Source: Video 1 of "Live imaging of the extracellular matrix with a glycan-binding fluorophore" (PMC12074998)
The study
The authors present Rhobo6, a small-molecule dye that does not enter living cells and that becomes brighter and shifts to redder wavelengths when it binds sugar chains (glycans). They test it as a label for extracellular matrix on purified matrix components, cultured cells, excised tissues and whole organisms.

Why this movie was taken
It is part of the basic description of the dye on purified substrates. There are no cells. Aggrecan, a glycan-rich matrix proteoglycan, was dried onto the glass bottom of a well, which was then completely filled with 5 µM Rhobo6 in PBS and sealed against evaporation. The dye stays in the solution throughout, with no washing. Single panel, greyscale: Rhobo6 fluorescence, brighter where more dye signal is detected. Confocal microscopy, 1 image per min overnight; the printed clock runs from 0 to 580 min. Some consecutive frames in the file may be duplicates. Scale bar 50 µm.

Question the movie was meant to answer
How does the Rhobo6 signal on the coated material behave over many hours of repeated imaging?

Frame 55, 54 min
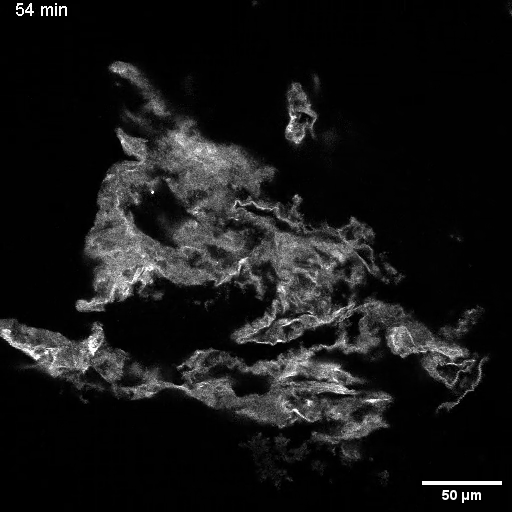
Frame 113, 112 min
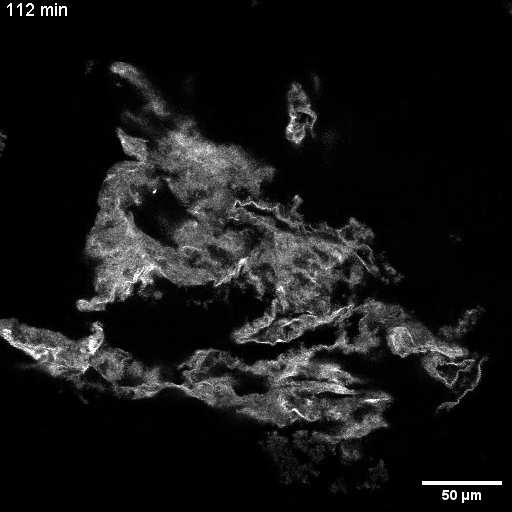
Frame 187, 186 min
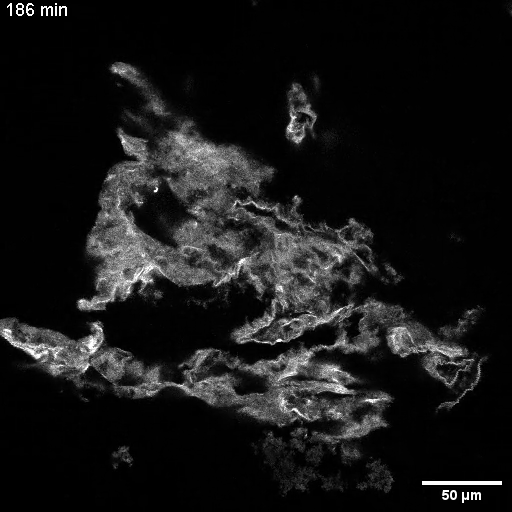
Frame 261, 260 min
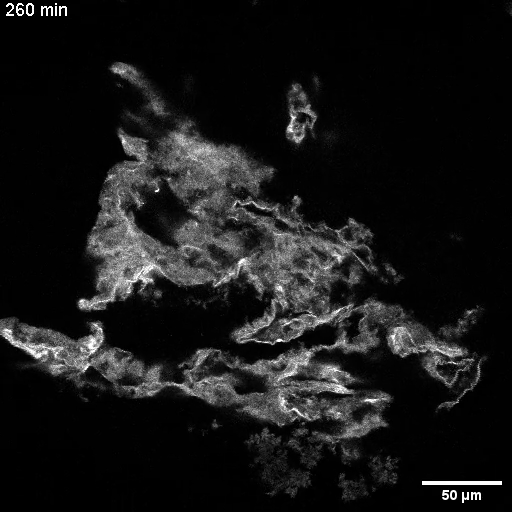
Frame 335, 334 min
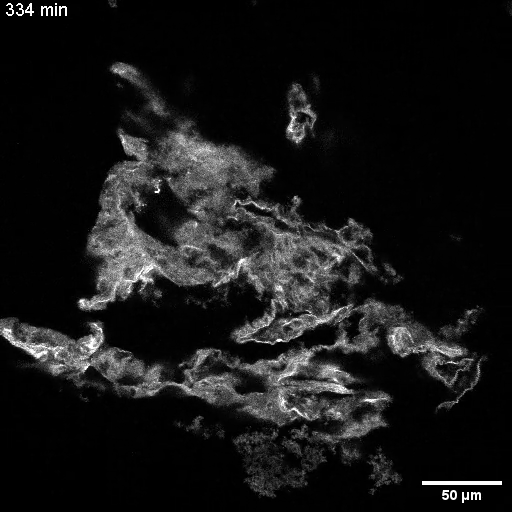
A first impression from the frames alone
Late-arriving loose clusters look brighter on arrival than early ones, so the mobile material may change while suspended. Seen in frames: the drifting clusters of frames 17 and 83 are barely above background, whereas those near the tapered tip (frames 465-514) and beside the branched cluster (frame 498) are plainly brighter on arrival. The settled main lobe brightens about threefold over the run (earlier measurement), while anchored sheets rise only about 7%. Inference: tighter packing after docking cannot by itself explain pieces that are already brighter when they arrive. Suspended particles may compact, accrete further aggrecan, load more dye, or be growing dye aggregates. Partial overlap with the optical section is the main alternative. If real, the field contains two dye-bearing populations with different kinetics, which matters for any overnight quantification with dye left in the bath.

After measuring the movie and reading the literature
Drifting clumps show no lasting brightness trend
Loose dye-stained clumps drifting past a dried aggrecan coating were dim in the first half hour or so, but the 19 arrivals after frame 50 show no significant brightness trend, and the clearest rises were in a minority of clumps (5 of 18 tracks) lying against the coating.

The deciding test, brightest-plane intensity of each cluster, cannot be run: this movie has one optical plane. What follows is what that plane can say.

Aggrecan dried on glass leaves anchored sheets and loose, lacy clusters that drift in and sometimes lodge beside them. The first reader proposed that late clusters arrive brighter, so the material must change while suspended.

The early half of the observation holds, on few cases. Two of three grouped arrivals in the first 50 frames are dim. But frame 83's cluster, cited as barely visible, enters at frame 80 with a bright-end value (p90) of 32 on a near-zero background, and clusters at frames 46, 114 and 178 reach 39-51, like those at frames 440-526. Across 22 grouped arrivals the correlation with time is weak (mean 0.20, p90 0.39); in the 19 after frame 50 it is 0.03 and 0.18. Against this, ungrouped pieces, large pieces (p90 0.64) and high thresholds (mean 0.64-0.66) trend upward, and keep a non-significant positive tendency after the first hour or so. A modest effect is not excluded.

The main late example was measured after it had stopped. The tip cluster came in with p90 39 and reached about 67 while lodged. Much of this went with a fivefold growth in area; its mean per pixel rose only 10% in the main track.

If all loose material brightened in suspension, arrivals should keep pace with the settled lobe. Instead they begin brighter and end dimmer (-0.78, n=22).

I then tracked every held clump. Mean brightness rose by at least 20% in 5 of 18 segments, including the lobe (15.8 to 36.0). All five are among the seven lying against the deposit; none of the other eleven did so. That association was noticed afterwards, the segments are not all independent, and stray light from the deposit or vertical movement could contribute. Area grew in 15 of 18. Only one rising clump brightened without growing, so added material or greater overlap with the section is more likely than packing alone; this is inference. Anchored regions rose 2-6% and dim static pixels did not rise, so instrument drift is not the cause.

Slow dye loading is unlikely, since the preprint reports overnight dye incubation. Dye aggregates are untested.

The paper uses the movie only to show absence of photobleaching. Its ROIs avoid the loose lobe, although its panels show it. Flocs that accumulate or coarsen are known in laminin and colloids. The practical point is small: leave unanchored flocs out of overnight ROIs.

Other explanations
1. Suspended material gets brighter (the reader's idea): about 12%. For: dim early pieces; >=200 px pieces p90 rho 0.64. Against: 19 arrivals after frame 50 flat; frames 46, 114 and 178 already bright.
2. Partial overlap with the optical section or vertical movement as the main cause of the held-clump rises: about 23%. For: one plane; area and peak rise together; anchored parts shift locally by up to about 1.6 px. Against: the early lobe is finer-grained than the late one, not blurred, and its rise lasts hours.
3. Slow dye loading: about 3%. Against: the preprint says the well was incubated overnight with dye first (the final Methods passage does not say overnight), and gives >90% of signal by 60 min, measured on collagen gel.
4. Growing dye aggregates: about 2%; untested. HPLC purity over 72 h does not address it.
5. Laser, detector or display drift as main cause: rejected, since 3 of 3 anchored ROIs and dim static pixels are stable.

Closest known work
Opened: PMC12074998 (source), same movie, anchored ROIs only. PMC11100790 (preprint), same experiment, adds overnight dye incubation. PMC4190072 (polymerised laminin), nearest as material: a loose flocculated protein meshwork on glass whose fractal dimension rises (1.55, 1.62, 1.70 at 1, 8, 12 h) as protein accumulates; differs in protein, fixed and antibody-stained samples, and no tracking of drifting pieces. PMC11869300 (depletion gels), nearest as physics: attractive colloid strands coarsen and densify over time by confocal; differs in material and no glycan dye. Not opened: PMC4648834 (aggrecan aggregates in cartilage, review). Left as new: only a one-movie description that some loose aggrecan pieces held at a deposit gain Rhobo6 signal; growth and coarsening of flocs is a known kind of behaviour.

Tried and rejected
Exact frame duplication (none). Display or laser drift. Whole-field lateral drift (0.05-0.65 px; local shifts up to about 1.6 px). The brightest late "arrival" (frame 527, mean 47.6) is the tip cluster after a jump, so it was excluded. Single-frame grain measure, noise-limited, replaced by frame-to-frame correlation. My first draft said held clumps generally get brighter: narrowed after systematic tracking gave 5 of 18. The draft also counted three held clumps as dimming from hand-chosen boxes; in systematic tracking one of them (frames 150-212) keeps its mean (23.5 to 24.2) and one is too short to qualify, so only edge-cropped segments clearly fall. The segmentation detects the obvious lobe rise, but 19-22 arrivals could miss a small trend.

